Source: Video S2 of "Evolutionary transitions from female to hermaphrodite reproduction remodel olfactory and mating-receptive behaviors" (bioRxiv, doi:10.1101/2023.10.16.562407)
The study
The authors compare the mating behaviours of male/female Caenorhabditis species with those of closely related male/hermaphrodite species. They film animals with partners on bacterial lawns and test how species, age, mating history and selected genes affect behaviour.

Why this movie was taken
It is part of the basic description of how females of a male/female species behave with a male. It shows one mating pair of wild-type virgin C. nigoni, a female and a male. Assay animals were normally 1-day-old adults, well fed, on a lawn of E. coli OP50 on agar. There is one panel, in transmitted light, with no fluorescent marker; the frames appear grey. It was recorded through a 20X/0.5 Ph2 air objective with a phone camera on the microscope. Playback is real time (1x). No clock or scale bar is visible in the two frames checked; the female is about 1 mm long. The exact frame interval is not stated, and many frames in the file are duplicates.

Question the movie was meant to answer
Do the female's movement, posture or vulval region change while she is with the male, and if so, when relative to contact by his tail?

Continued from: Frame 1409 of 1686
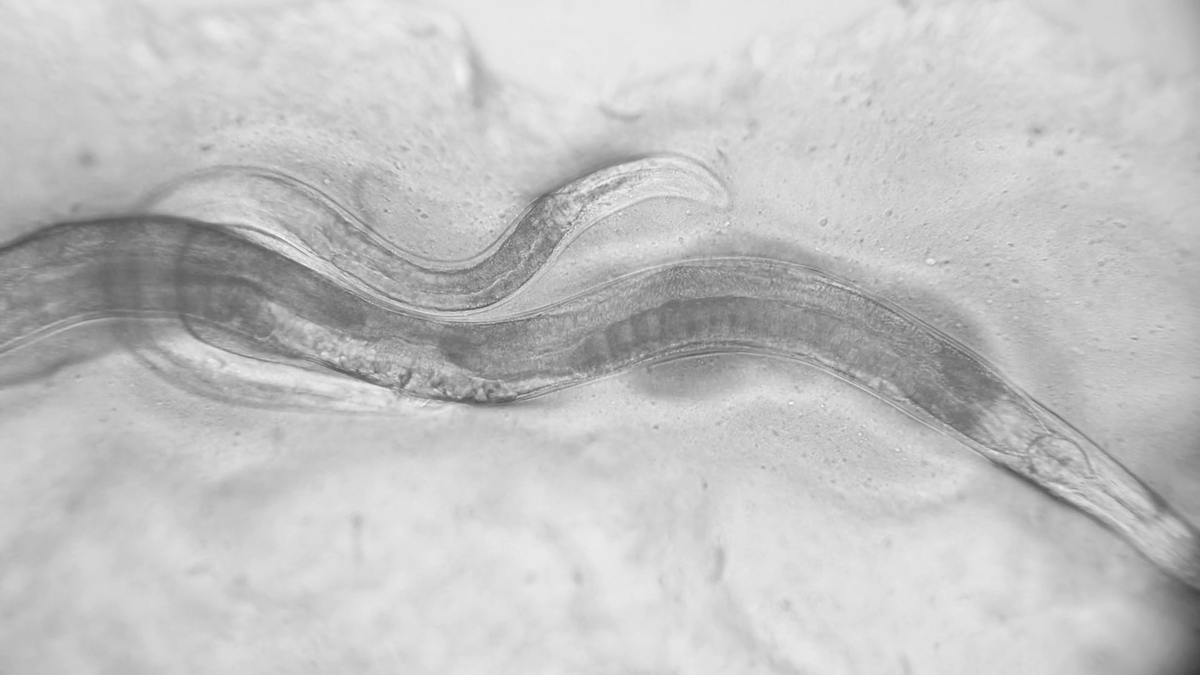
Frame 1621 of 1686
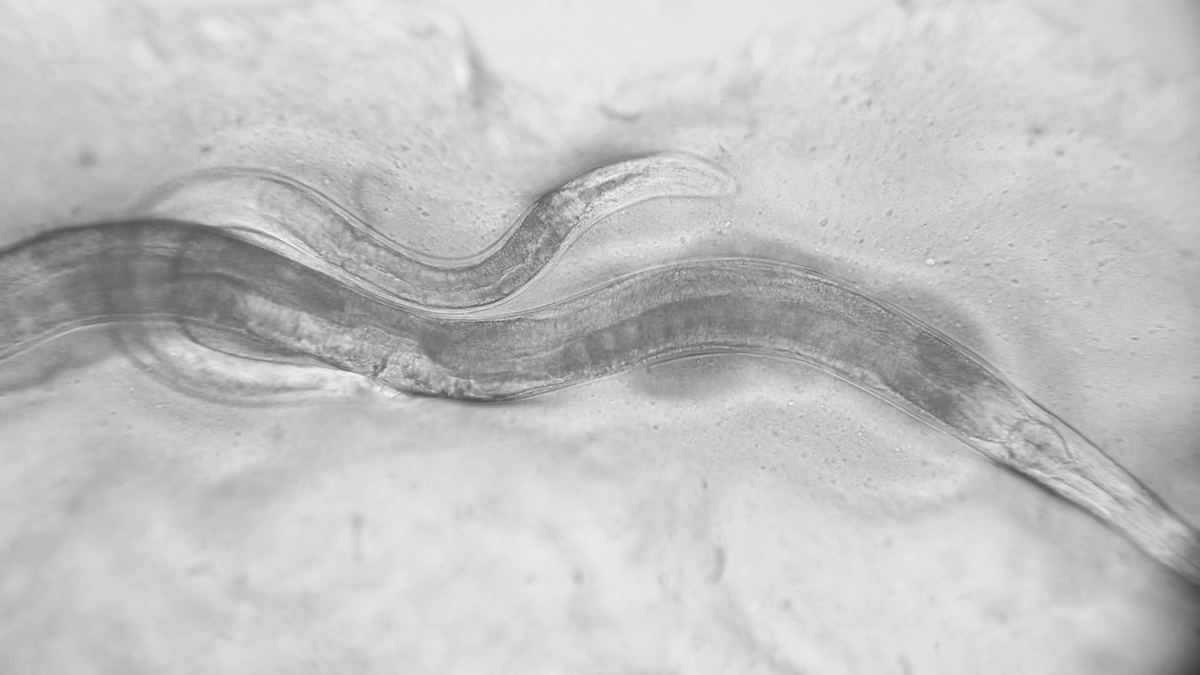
The female ends her long stillness with a late backward slip while the male's tail is still at her vulva. She is quiet for most of the interval. Then, from about frame 1565, her pharyngeal bulb, gut patch and vulval slit all move tailward by roughly a quarter of a body width, against an unmoving lawn. Her bends keep their places, so her body-wall muscles are probably passing a weak backward wave, though a tug by the male could contribute. Her motor circuit is therefore not firmly shut off by tail contact.

The male's tail rides with her vulva by about the same distance. This repeats the coupling seen when he first arrived and supports real grip, though inserted spicules cannot be resolved. His earlier neck curling simply comes and goes.

The V-walled slit and the pale dome above it move with her body as one unit. The dome neither empties nor enlarges, so the probable ejaculate stays in place despite the slip.

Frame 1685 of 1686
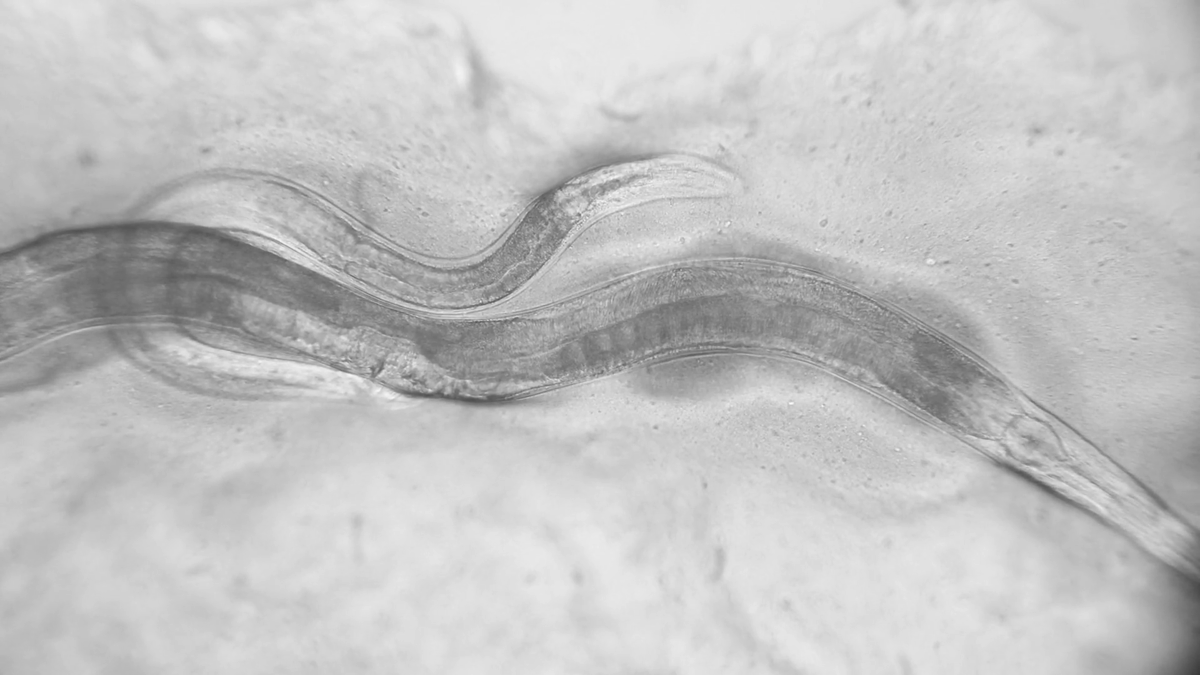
The female settles back into stillness, so the backward slip was a brief lapse and not the end of her quiet state. It runs on by only a few hundredths of a body width; after about frame 1650 her pharyngeal bulb, gut bands and vulval slit keep their places on the lawn, with no body-wall wave. The male's tail stays beside her vulva and his coil holds, while his head only straightens slightly and bends back.

Brief backing can therefore interrupt her suppressed crawling without breaking the coupling. Over the movie she kept moving until contact, opened her vulva briefly and backed in a burst as his tail arrived, and became mostly still only after the tail stayed. That order fits a contact-triggered response or sedation by the male, which this single pair cannot separate. The pale dome of probable ejaculate still fills the uterus above the vulva. Spicules were never resolved, so insertion rests on the coupling, the splayed slit and that filling.

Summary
Mating requires a male to find and hold the vulva while his partner's motor circuit sets her speed. The frame interval is not stated; matching the authors' contact time of 12 s to frame 350 implies about 29 frames per second. The male backs throughout, head trailing. From 1 to 28 the female creeps forward, then backs until about 97, crawls forward until about 193, and backs again after 205 as his tail turns around her posterior body.

He then scans her ventral side and his tail reaches her vulva at about 343–352. She backs as he approaches, except for a short headward creep near 301–325. At 352–400 her vulva opens while she backs by one body width; the cuticle closes again by about 424. The two then move as a coupled unit and she slows. From 561 she is nearly still. The slit splays into a V from about 745, and at 785–900 the uterus above it fills with pale material, probably ejaculate. A slip of about a quarter of a body width at 1565–1650 interrupts the stillness.

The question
Yes: movement, posture and vulva all change after tail contact at the vulva. First body contact predates frame 1 and does not stop her. The vulval response is fastest: within about half a second the slit is drawn inward, its depth falls to about a third, and bands fan out on both sides, as expected from vulval muscle contraction. It lasts about two seconds. Quiescence comes later: she backs in a burst, drifts, then holds fixed, shallow bends with a straightened neck for about 34 s (561–1565), longer than the authors' 30 s criterion for sedation.

One pair, without a solitary baseline or resolved spicules, cannot separate her own response from restraint or sedation, nor fully exclude his pressure in deforming the vulva.

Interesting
1. The uterus fills about 15 s after the vulva first opens, over about 4 s. In *C. elegans* sperm is released about 17 s after spicule insertion (PMC1564418), so insertion probably occurred near the opening. My confidence that this is ejaculate is moderate to high; males with labelled sperm would test it.

2. The female backs as his tail nears (232–301, 325–385), which closes the gap. This could be cooperation, but she backed earlier too, so my confidence is low. Tracking many pairs, with females alone and with males unable to reach the vulva, would test whether backing is timed to his approach.

3. Her neck lies free beyond his coil yet stays still (773–1565), which makes restraint alone a weaker explanation; my confidence is moderate. Calcium imaging of her motor neurons and vulval muscles would show whether opening and quiescence share a trigger. Males lacking spicule function or seminal transfer would test that trigger.

4. The male bends his head repeatedly while his tail stays anchored, so his head and tail circuits probably run partly independently during copulation. I am confident of the bending but unsure of its role.

